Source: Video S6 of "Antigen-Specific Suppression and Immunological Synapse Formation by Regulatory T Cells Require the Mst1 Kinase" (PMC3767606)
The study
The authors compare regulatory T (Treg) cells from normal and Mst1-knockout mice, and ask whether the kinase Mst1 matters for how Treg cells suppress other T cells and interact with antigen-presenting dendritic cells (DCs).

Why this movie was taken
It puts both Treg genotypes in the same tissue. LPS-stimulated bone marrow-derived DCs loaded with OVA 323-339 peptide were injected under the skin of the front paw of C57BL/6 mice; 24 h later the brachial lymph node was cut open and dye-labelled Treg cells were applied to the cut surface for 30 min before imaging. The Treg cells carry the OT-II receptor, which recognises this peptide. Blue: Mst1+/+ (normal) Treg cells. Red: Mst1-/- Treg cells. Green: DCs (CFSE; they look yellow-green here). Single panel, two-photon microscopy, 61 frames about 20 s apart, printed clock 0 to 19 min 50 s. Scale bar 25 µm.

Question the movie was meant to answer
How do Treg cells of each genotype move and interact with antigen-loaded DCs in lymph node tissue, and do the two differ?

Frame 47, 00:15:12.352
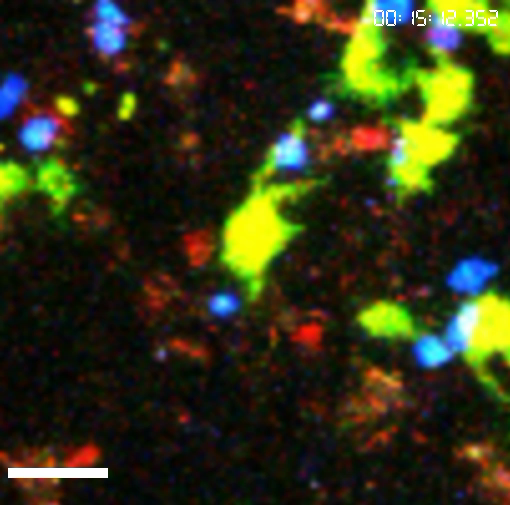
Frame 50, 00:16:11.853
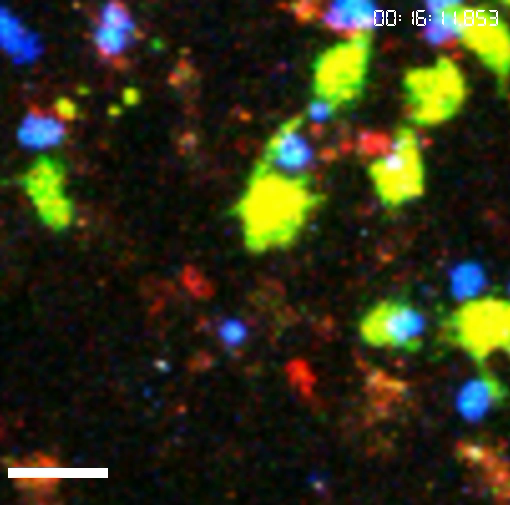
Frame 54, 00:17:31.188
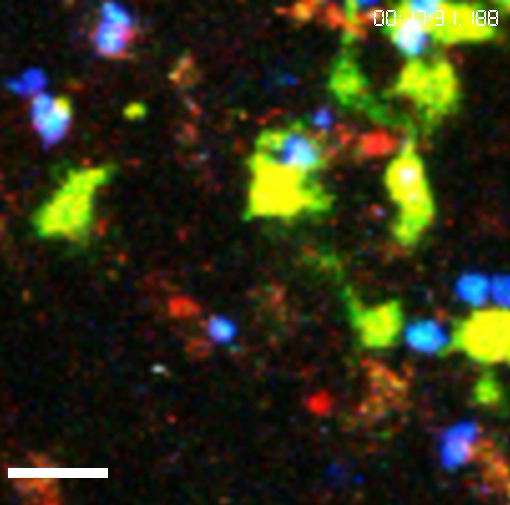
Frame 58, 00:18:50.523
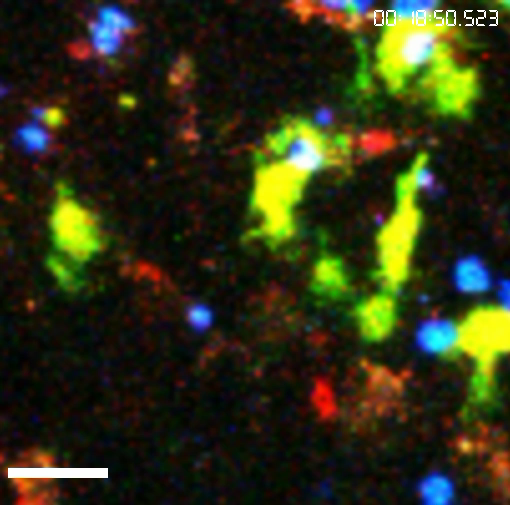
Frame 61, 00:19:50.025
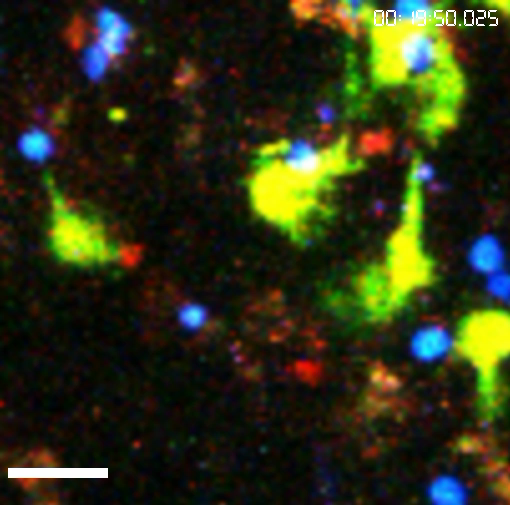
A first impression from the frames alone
The central DC wraps a ring- or cup-like rim around a round, immobile normal Treg cell. Seen: from about frame 52 a thin curved rim of DC signal arcs over the far side of the normal cell while the DC body lies on the near side, and the cell's signal overlaps the DC more by frames 57-59. The cell stays round and hardly moves for the whole movie, unlike other normal cells, which stretch and crawl. Inference: this may be a phagocytic cup around a dying or damaged Treg cell, a very broad synapse, or a DC crawling past with its edge over the cell. If the cell is dying, the longest attachment in the movie does not measure Mst1-supported adhesion, which would change the main comparison. The overlap is unclosed and the cell's signal persists, so uptake is not shown.

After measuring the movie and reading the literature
Dendritic cell re-covers an almost motionless Treg cell
In one cell pair, a dendritic cell covers a round, almost motionless normal regulatory T cell, backs off and covers it again at the end of the movie; because the first covering fully reversed, the final ring is not evidence of swallowing, but whether it is contact, overlap in depth or attention to a dying cell cannot be tested here.

What cannot be tested comes first: there are no z-sections, viability markers or signalling reporters, and the strand measurement has no random-direction control. Cause and mechanism are therefore open, and all claims concern one pair of cells.

The first reader saw the central dendritic cell (DC) form a rim around a round, nearly immobile normal Treg cell and wondered about a phagocytic cup. The rim is real. In the green channel it is a thin upper-left arc in frames 52-56 and a ring with a dark centre at frame 57. DC signal fills 6-17 of 36 sectors in frames 43-49, all 36 in frames 57-59, and 28 at the end, so the complete ring lasts about a minute and reopens. The cell is the roundest and slowest of 15 linked blue tracks, though two clumped cells are almost as slow; after drift correction it still shifts about 5.5 um late on.

The start of the movie changes the reading. In frames 6-9 the same DC covers the same cell more completely (36 of 36 sectors, overlap 0.90-0.99), then leaves it intact and unshrunk. It withdraws to about 27 um, with a thin strand visible by eye, and returns. A full ring is thus not evidence of uptake. Part of the rim rises where the strand lay, but its top-right part is new, so an old process does not explain all of it.

Comparison is mixed. One other blue cell is enclosed for 8 frames but is not seen released; others are only partly overlapped and separate again. Videos S4 and S5 contain no sustained full ring (0 of 2), only partial wrapping by eye.

Is the cell dying? No fragmentation or visible dye loss appears, but blue is clipped. Area falls about 18% by the end; the pooled blue median falls about 12%, which weakens but does not remove this sign. Arrest and roundness fit a synapse or poor health. With 2.5 um z-steps, overlap in depth also remains possible.

The paper shows this very cell in Figure 5E as a normal Treg cell in contact with DCs, ending before the rim, and never mentions rim or viability. The example is atypical beside the paper's 'stop and go' description, but its velocities pool hundreds of cells, so the main comparison stands. DCs engulfing T cells to make full contact is described in a review; hepatocytes capture live Treg cells. What is left is one cover-release-cover episode: modest evidence, low interest.

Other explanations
1) Projection: the DC passes above or below the cell (20%). For: z-step 2.5 um; overlap whitens without moving the blue outline. Against: ring with a dark hole at frame 57, smaller hole at 53. Needs z-sections; none supplied.
2) DC sampling or starting to engulf a dying or damaged Treg cell (20%). For: round, slow, area down about 18% by frames 57-61, cells laid on a cut surface; top-right lamella newly formed around it. Against: no fragments or visible dye loss, full release after the first covering, pooled blue area also down about 12%. Needs a viability marker; none exists.
3) Live-cell capture (cell-in-cell) (3%): nothing specific; the ring reopens.
4) Channel bleed or static artefact (2%): blue cells carry some green, but the rim is outside the blue mask and changes over time.

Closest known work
Nearest opened: PMC8366227, a review citing Benvenuti 2004: Rac1/2-deficient DCs fail at 'engulfing and establishing full contacts' with T cells. Same: DCs actively surround T cells as part of contact. Left as new: only that one Treg cell in a lymph node slice was covered, released and re-covered by one DC. Benvenuti 2004 not opened.
PMC5404712 (opened): DC WASp and actin in synapse structure; no tissue cup around Treg cells.
PMC4780025 (opened, passages only): DC synapse review; no Treg wrapping in the passages returned.
PMC7057271 (opened): hepatocytes engulf live Treg cells with lamellipodia and keep T cells over 22 h; different host cell, lasting enclosure.
PMC3499560 (abstract only): DCs phagocytose apoptotic T cells; makes rival 2 possible.
PMC6682365 (abstract only): stable OT-II naive T cell-DC contacts need DC ICAM-1; no wrapping in the abstract.

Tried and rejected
Dye loss as a death sign: blue flat but clipped, uninformative. Shrinkage as a death sign: not decisive; this cell falls about 18%, the pooled blue median about 12%, pool not matched. 'The rim is just the old strand': rejected for the top-right segment. Full ring unique to this cell: rejected, one other blue cell scores as high. Measured tether: not accepted without a random-direction control. Red-cell landmark jumped and was discarded; bottom-left debris match failed late, lower debris used, whose match is itself weak at times (0.64-0.80). Six searches (25-27, 33-35) found no DC covering and releasing a Treg cell; not exhaustive.

